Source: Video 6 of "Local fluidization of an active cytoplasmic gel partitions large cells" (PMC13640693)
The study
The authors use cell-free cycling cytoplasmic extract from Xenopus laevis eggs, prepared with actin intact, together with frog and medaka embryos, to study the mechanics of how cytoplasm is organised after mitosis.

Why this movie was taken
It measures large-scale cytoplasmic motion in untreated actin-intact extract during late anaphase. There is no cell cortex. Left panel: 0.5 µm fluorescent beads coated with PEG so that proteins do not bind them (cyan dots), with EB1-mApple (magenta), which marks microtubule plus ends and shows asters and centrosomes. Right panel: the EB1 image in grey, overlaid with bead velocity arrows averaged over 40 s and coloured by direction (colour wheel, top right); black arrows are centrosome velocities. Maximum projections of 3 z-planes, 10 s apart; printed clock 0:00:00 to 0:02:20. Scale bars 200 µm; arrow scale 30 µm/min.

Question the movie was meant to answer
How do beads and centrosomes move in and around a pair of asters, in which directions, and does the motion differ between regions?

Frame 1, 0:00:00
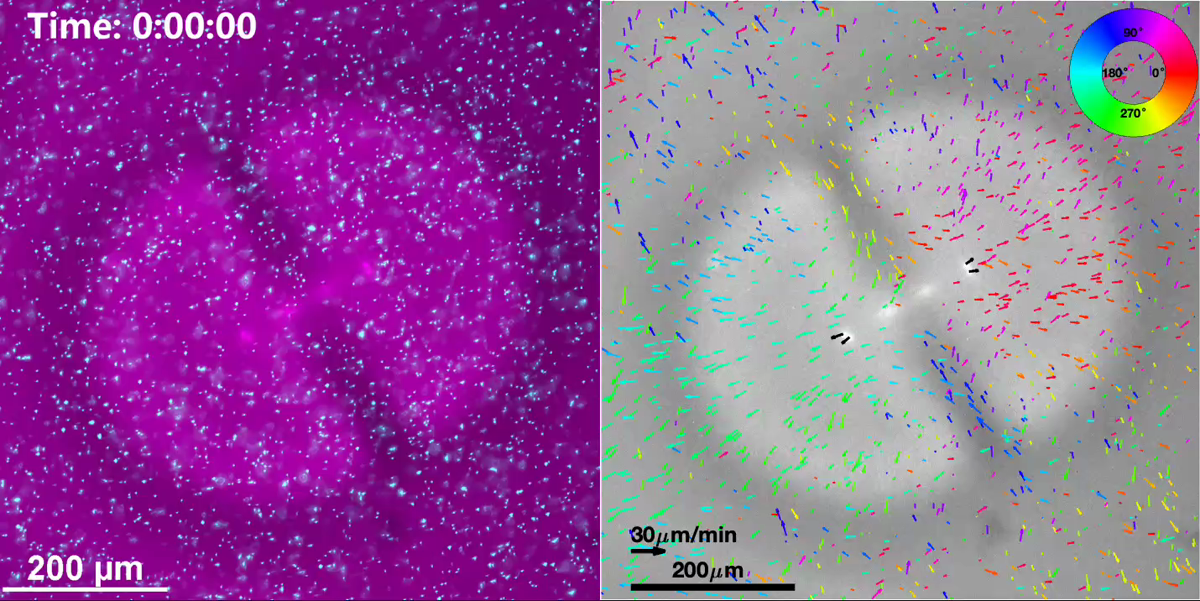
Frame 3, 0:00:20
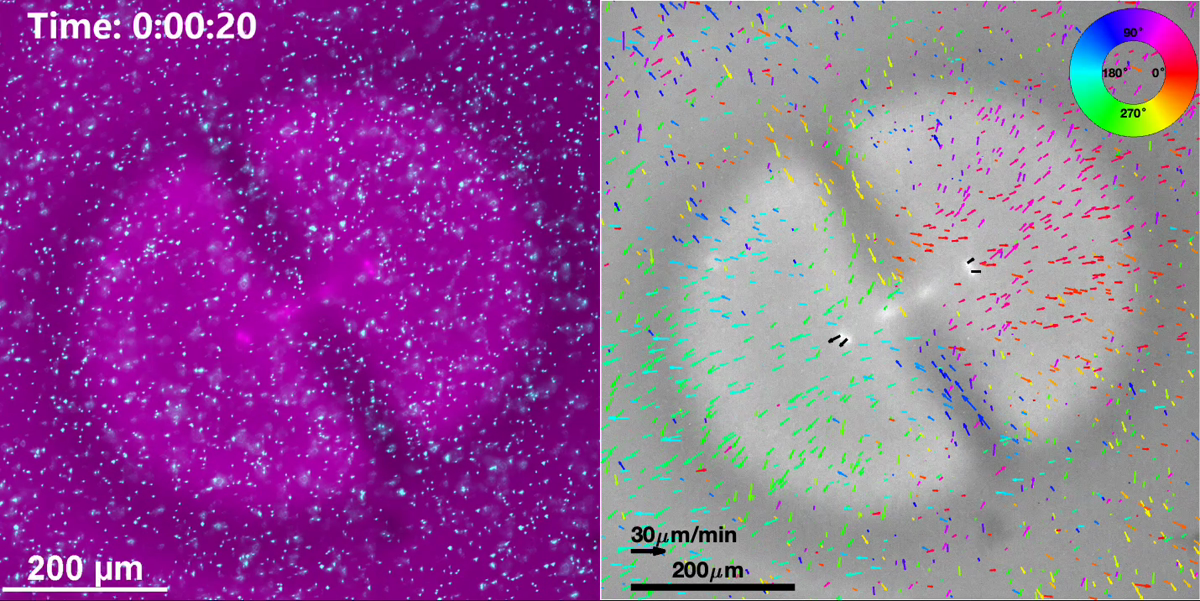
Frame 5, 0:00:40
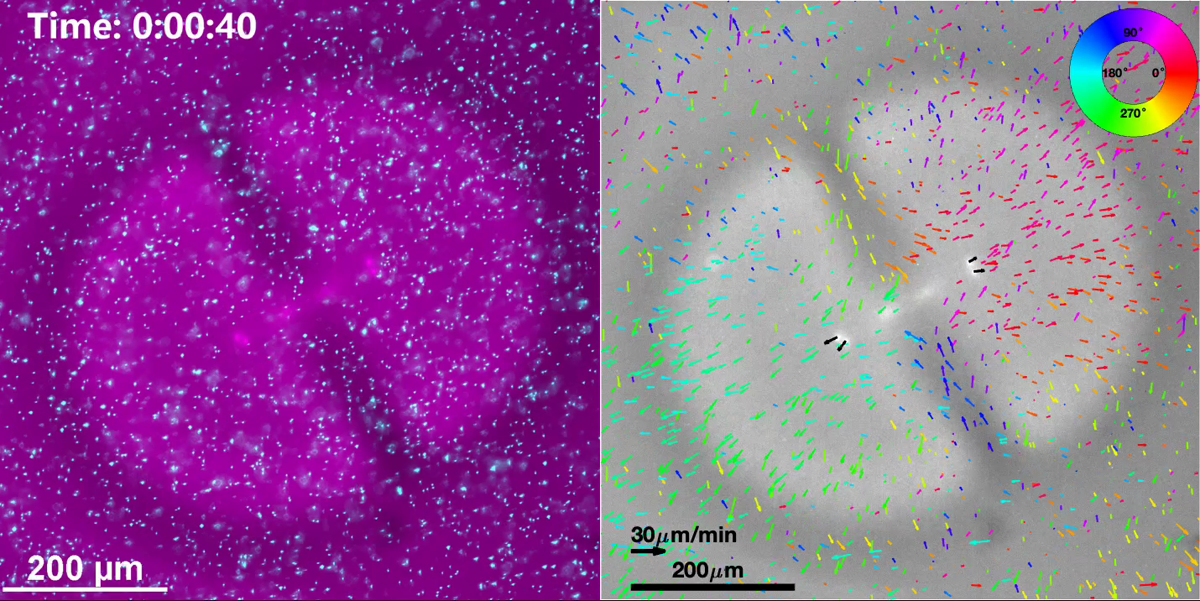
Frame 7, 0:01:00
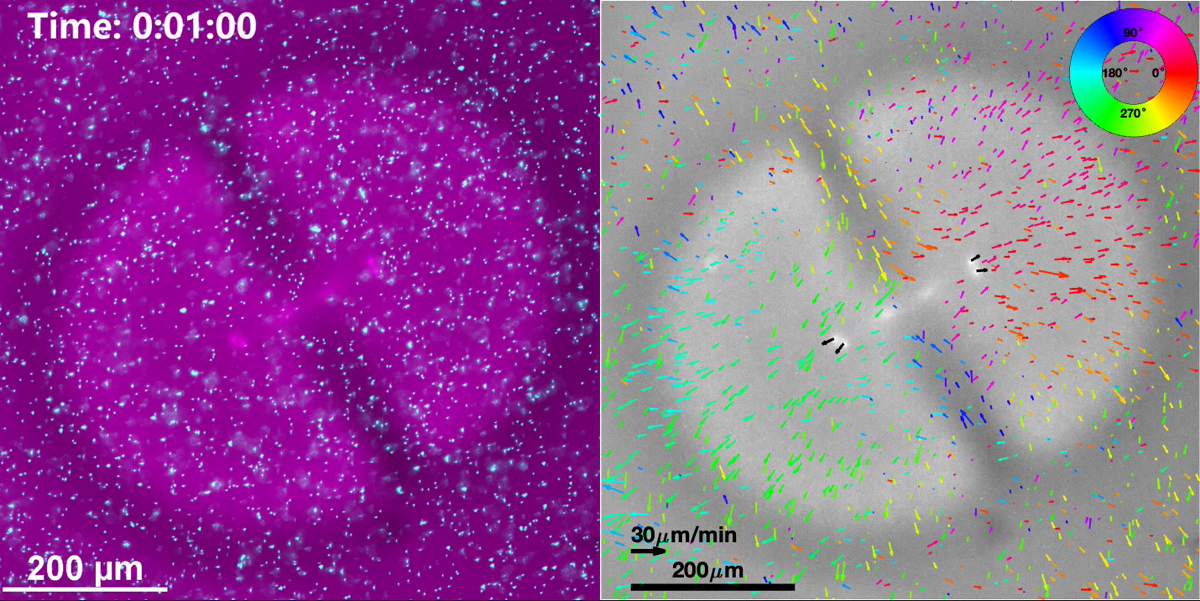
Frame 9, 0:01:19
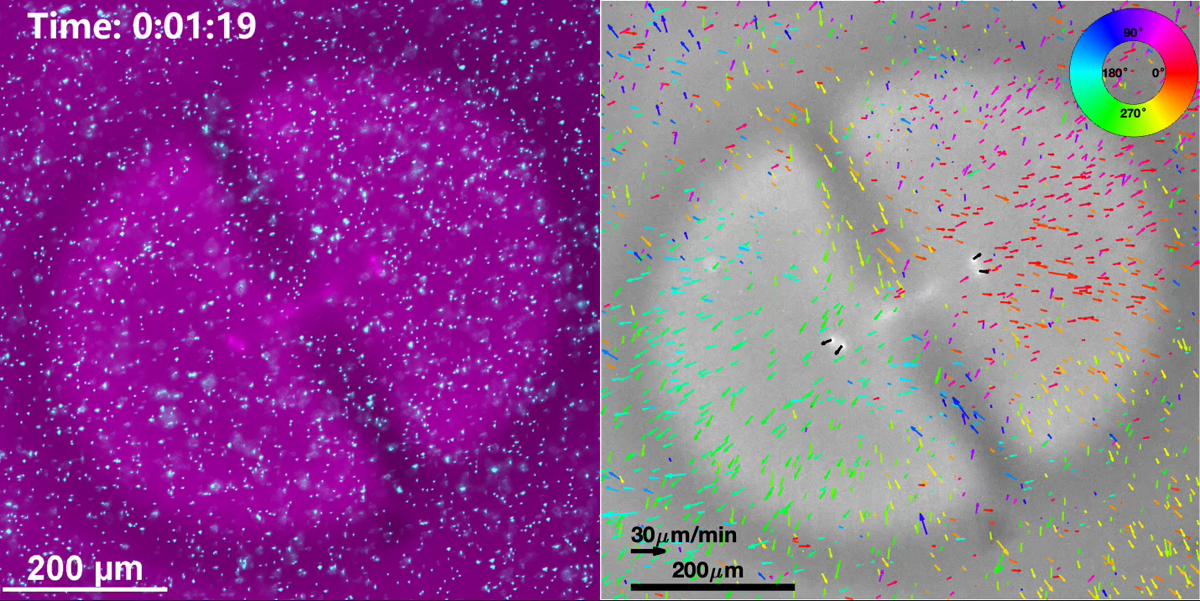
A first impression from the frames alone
Bead flow inside an aster may expand in both in-plane directions, which a thin incompressible layer cannot do without out-of-plane or porous supply. Seen: beads fan toward the flanks in both asters. In the lower-left aster they also speed up from behind the centrosomes (about 8 µm/min) to the outer half (about 13). Fanning plus axial stretch means positive in-plane divergence. Established: bulk cytoplasm is nearly incompressible. Inference: the layer may be thinning, material may be arriving from other z-levels, or beads may be following a swelling network while fluid permeates it separately. Inflow through the gap feeds the inner face, but it does not by itself explain expansion deep inside an aster. The earlier notes used incompressibility to explain refilling but did not test it inside the asters.

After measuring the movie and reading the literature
Separating asters spread in-plane in one movie
In one movie of frog-egg extract, the imaged slice of both separating asters spreads by a few per cent in just over two minutes while tracer beads, pooled over both, stay about equally dense, which suggests, without showing it directly, that material arrives from above or below.

The tests that would settle the mechanism could not be run: there is no z-tracking, drop depth, separate fluid marker or second free-flow movie. What follows rests on one plane of one movie with two asters.

When asters separate after mitosis, do they translate as intact pieces of cytoplasm, or spread? Re-tracking the raw beads shows spreading in 2 of 2 asters: 0.046/min in the lower-left and 0.034/min in its sister, in all three time thirds. The tracker returned zero for synthetic divergence-free motion and the right value for imposed expansion. The map has both signs: expansion over most of the asters and gap, about zero around the lower-left centrosomes, and zero to slight compression at the front.

Several results narrow the finding. Stretch along both axes deep inside holds in 1 of 2 asters; the sister fans sideways, holds a plateau, and slows at its front. Just behind its centrosome, divergence is not distinct from zero. Expansion is not special to asters: two field corners are positive, and beads beyond 330 µm spread by 5%. The in-plane balance does not close within view.

In this plane, inflow is 48% of outflow at 100 µm radius but 14% at 200 µm, so the gap alone does not supply the spreading. Bead counts test what does. Within 250 µm, 41 moving patches gained 7.0% beads and 6.1% area; four groups of patches sorted by area change kept density within about 1%, each with about 7% error. That disfavours a swelling network with a fixed set of beads and favours bead-carrying supply from other depths. It does not exclude additional fluid permeation. Aster by aster the match is looser: lower-left patches allow no bead gain, small lower-left circles gain beads faster than area, and the outer ring tends to lose density. Changing bead visibility had no independent control.

The stated paradox weakens because the sample is an open 1.8 µl drop under oil, imaged in three planes 5 µm apart. A slice of a three-dimensional flow need not conserve area. Vertical convergence is inferred, about 70% likely; general spreading of the drop may be part of it.

The paper plots axial plateaus and gap inflow and treats them as incompressible balance. I found no test of that in the text read; its figures, including Fig. 4, could not be opened. The nearest paper opened saw axial slowing toward the front in ~20 µm cells, which matches one aster here and contrasts with the other. What remains new is the divergence, flux ratio and bead balance. Bead z-tracking through the drop would decide.

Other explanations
1. In-plane swelling of a network that keeps its beads while fluid permeates: predicts no bead gain. Disfavoured in the pool (lower bound 1.02), not in lower-left alone. Note the limit: the count tests for bead-carrying supply; it cannot exclude extra fluid permeation on top. About 15%.
2. Spreading and thinning of the whole drop: a form of vertical convergence. Positive corners and whole-field fit favour some contribution; the non-positive ring argues against uniform spreading. Not separable here; included within the 70%.
3. Growing bead visibility inside asters: would mimic bead gain but not track divergence. Brighter beads alone gave similar gains (x1.076, x1.082), and the whole-field count was flat. No independent intensity control was run. About 10%.
4. Tracking bias or magnification: synthetic controls and a map of both signs argue against it. Under 5%.
5. Gap inflow in this plane alone: insufficient, 14% of outflow at r=200 µm.

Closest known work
Nearest opened: PMC7759381 (Pelletier 2020, passages). Same: extract networks co-move; the aster deforms as a gel, 'locally compressing or stretching'; cytosol is advected, possibly permeating. Different: flow cells ~20 µm deep; near the interaction zone ~20% faster than the centrosome and leading edge ~20% slower, i.e. axial compression. The upper-right front here also slows, so the contrast holds only for lower-left.

PMC13640693 (source, opened): axial profile and gap inflow.

Not opened, search abstracts only: PMC6018151 (poroelastic actomyosin sheets), PMC12979205 (cytoplasmic partitioning).

Left as new, in the passages read: in-plane divergence, the in/out flux ratio, and bead number following area.

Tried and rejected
Uniform magnification or focus change (both signs in map). Tracking bias. Axial speed rise in both asters (1 of 2 only). In-plane gap inflow as full supply. Fixed bead number in the pool. Small circles as a per-aster test: too scattered, and lower-left disagreed with constant density. Other movies as controls: unsuitable. Not run: z-tracking, intensity control for bead visibility, medaka movie, needle movies before stretching.

